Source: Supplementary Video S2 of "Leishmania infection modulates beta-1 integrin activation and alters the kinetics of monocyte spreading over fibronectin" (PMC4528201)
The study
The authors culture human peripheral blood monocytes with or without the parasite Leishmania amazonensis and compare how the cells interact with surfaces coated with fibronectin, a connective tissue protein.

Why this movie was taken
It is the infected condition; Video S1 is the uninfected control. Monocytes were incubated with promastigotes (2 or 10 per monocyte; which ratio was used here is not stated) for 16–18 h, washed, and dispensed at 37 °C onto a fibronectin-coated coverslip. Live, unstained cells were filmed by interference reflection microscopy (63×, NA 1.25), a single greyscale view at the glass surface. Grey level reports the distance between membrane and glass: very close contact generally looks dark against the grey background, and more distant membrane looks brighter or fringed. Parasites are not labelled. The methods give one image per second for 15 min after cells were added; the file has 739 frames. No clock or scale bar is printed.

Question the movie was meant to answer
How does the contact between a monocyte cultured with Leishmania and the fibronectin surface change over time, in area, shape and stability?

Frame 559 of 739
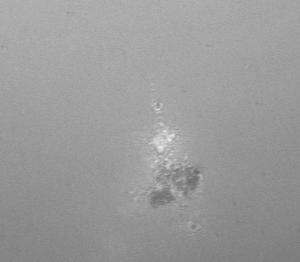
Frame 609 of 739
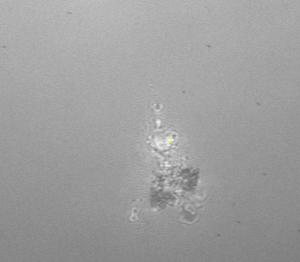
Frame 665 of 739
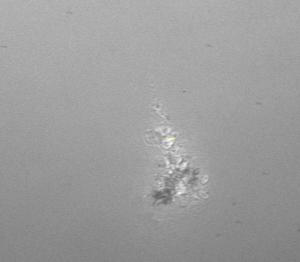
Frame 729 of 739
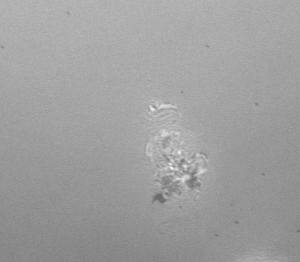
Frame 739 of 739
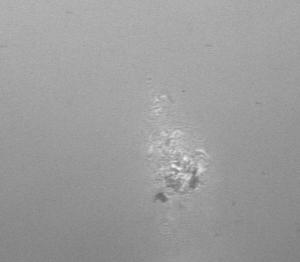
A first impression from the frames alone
A connecting strand thickens, the ringed spot enlarges, then both give way to a fringed arc. Seen: bright beads lie between base and ringed spot at 609-612; a thin kinked line is visible near 654-675; by 696 it is a sinuous band ending at an enlarged ring; at 717 the ring is larger still; by 729 an arc with parallel fringes has replaced it, and this breaks up by 739. The order suggests one process rather than unrelated folds. Inference: membrane or cytoplasm may move along a tether to its anchor and open into a sheet or bleb, or a promastigote (body plus flagellum) may be moving there. It coincides with late loss of the main footprint, so load transfer to this tether is possible.

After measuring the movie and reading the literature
A late, brief membrane fold beside a fixed spot
In one Leishmania-exposed monocyte that had already lost most of its grip on the glass, a narrow bright band, probably a membrane fold, appeared beside a small fixed spot, reached past it, was followed by stripes and broke up within about twenty-five images, much as folds do in two uninfected cells.

Late in this film a monocyte cultured with Leishmania has lost most of its grip on fibronectin-coated glass. Beside the remaining footprint lies a small ringed spot, fixed in place since about frame 233. The first reader saw a strand thicken towards it, the spot enlarge, and both give way to a striped arc.

One claim fails, and I withdraw it from my first draft: that brightening travels from cell to spot. A rank test at 21 positions gave no reliable order (correlation 0.07-0.38), and dropping the positions nearest the cell changed the answer. Only the part beyond the spot lengthens in order (0.83-0.90, seven overlapping positions).

The event itself, one in one cell, is real. The middle of the strand gives no signal through about six cycles of focus wobble (0.3 +/- 2.5 grey levels), then climbs to 43-48 at frames 707-709. Stripes follow between arc and cell in all five images from 711 to 719, far stronger than earlier and absent from an empty strip. The arc's brightest edge ends further from the cell, though it jumps between stripes on the way.

Other parts need changing. The spot is not shown to grow: the band merges with its rim. The earlier beads and thin line are not shown to be stages of one process: the beads disappear before the line appears, and the line's signal partly follows focus. Load transfer is unsupported, because 88% of the footprint had gone before the band formed.

The simplest account, which I put at about 0.7, is an ordinary monocyte ruffle: a thin sheet whose edge nears the glass, then slopes or lifts. Both uninfected cells in Video S1 make transient bright arcs, one with visible outer stripes, and this cell made a similar band earlier, apart from the spot. I could not compare rates, because my automatic detector missed the very band I wanted it to find. Human monocytes are known to move with curved sheets touching by their lower edge (PMC4848558); fibroblast sheets are known to advance past attachments on thin processes (PMC4167701).

Seen are a band, a fixed spot and stripes. Untested are the membrane's identity, its lifting, the cause, and any role of infection. The spot could be an attachment, debris, a membrane remnant or a stuck parasite; a swimming parasite is unlikely because it does not move.

The paper mentions protrusions and unstable contacts in infected cells, and Fig. 5 plots area only. This is a modest new example of familiar behaviour, and nothing here makes it specific to infection.

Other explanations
1. Sheet guided along an existing tether or retraction fibre to an anchor. For: fixed ring at 233-693; faint line beside it at 653-677; faint beaded trail beyond it in every window from 300 on, where the ordered extension occurs. Against: base-to-ring order failed; the line partly follows focus; mid-strand signal is zero before 689, so no continuous tether is seen. The trail lies near a codec block edge (column-difference maxima at x 143, 151, 159), although its dots shift about 2 px with the specks, which favours a real object. About 0.25 as an addition to the main explanation; about 0.08 for membrane flowing along a tether.
2. Promastigote (ring = body, strand = flagellum). Against: ring immobile over more than 200 images, no beating seen, and the strand gives way to a wide fringed arc. Not excluded that the ring is a stuck or dead parasite (no label). About 0.05 for a moving parasite.
3. Bleb. Against: sinuous band and nearly straight fringes, no round expanding ring system. About 0.07.
4. Focus, drift or compression artefact. Against: about six focus cycles without mid-strand signal, and a clean empty strip. About 0.03 for the event; probably contributes to the early line and exact ring radius.
5. Load transfer. Against: 88% of the footprint was gone before the band, with no step at it. Force is not measured. About 0.05.

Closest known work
Nearest: PMC4848558 (opened at passages). Human blood monocytes on 2D plastic make rapidly remodelled curved planar protrusions, with only the cell body and lower sheet edges touching. Same: cell type and edge-touching transient sheets. Differs: fluorescence not IRM, no Leishmania or fibronectin, no fixed ring. Left as new: only one example seen by IRM in a poorly spreading Leishmania-exposed cell, beside a fixed spot.
PMC4167701 (opened at passages): fibroblast lamellipodia on fibronectin advance along a filopodium to and past its adhesion, sometimes in under 20 s; IRM also used. Same: a sheet moving past an attachment on a thin process. Differs: labelled integrin, fibroblasts, many events; here a thin process is not established.
PMC10497540 (opened at passages): leading edges coil around suspended fibres; loose resemblance only.
PMC9786993 and PMC7617726 (not opened; openings): migrasomes on retraction fibres, an untested identity for the spot.
PMC10416637 (not opened; opening): Leishmania alters host-cell migration and actin.
PMC4528201 (source, opened): protrusions mentioned, this event not.

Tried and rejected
Base-to-ring travel: claimed at first from selected onsets, withdrawn after the rank test; only extension beyond the ring kept. Automatic band count: 5 events in S2 and 23 in S1, but the detector missed the 699-711 band itself, so the counts are not used. S1 fringe power (20-76): best of many windows over cell texture, not like-for-like, not used. Focus as cause: rejected for band and fringes, partly accepted for the thin line. Drift, identical consecutive images and an image seam at x = 150 (no step, but an 8-px codec grid exists) were checked. Ring growth: mostly the band merging with the rim. Footprint loss timed to the band: rejected. No pixel scale, so no micrometre values are claimed.

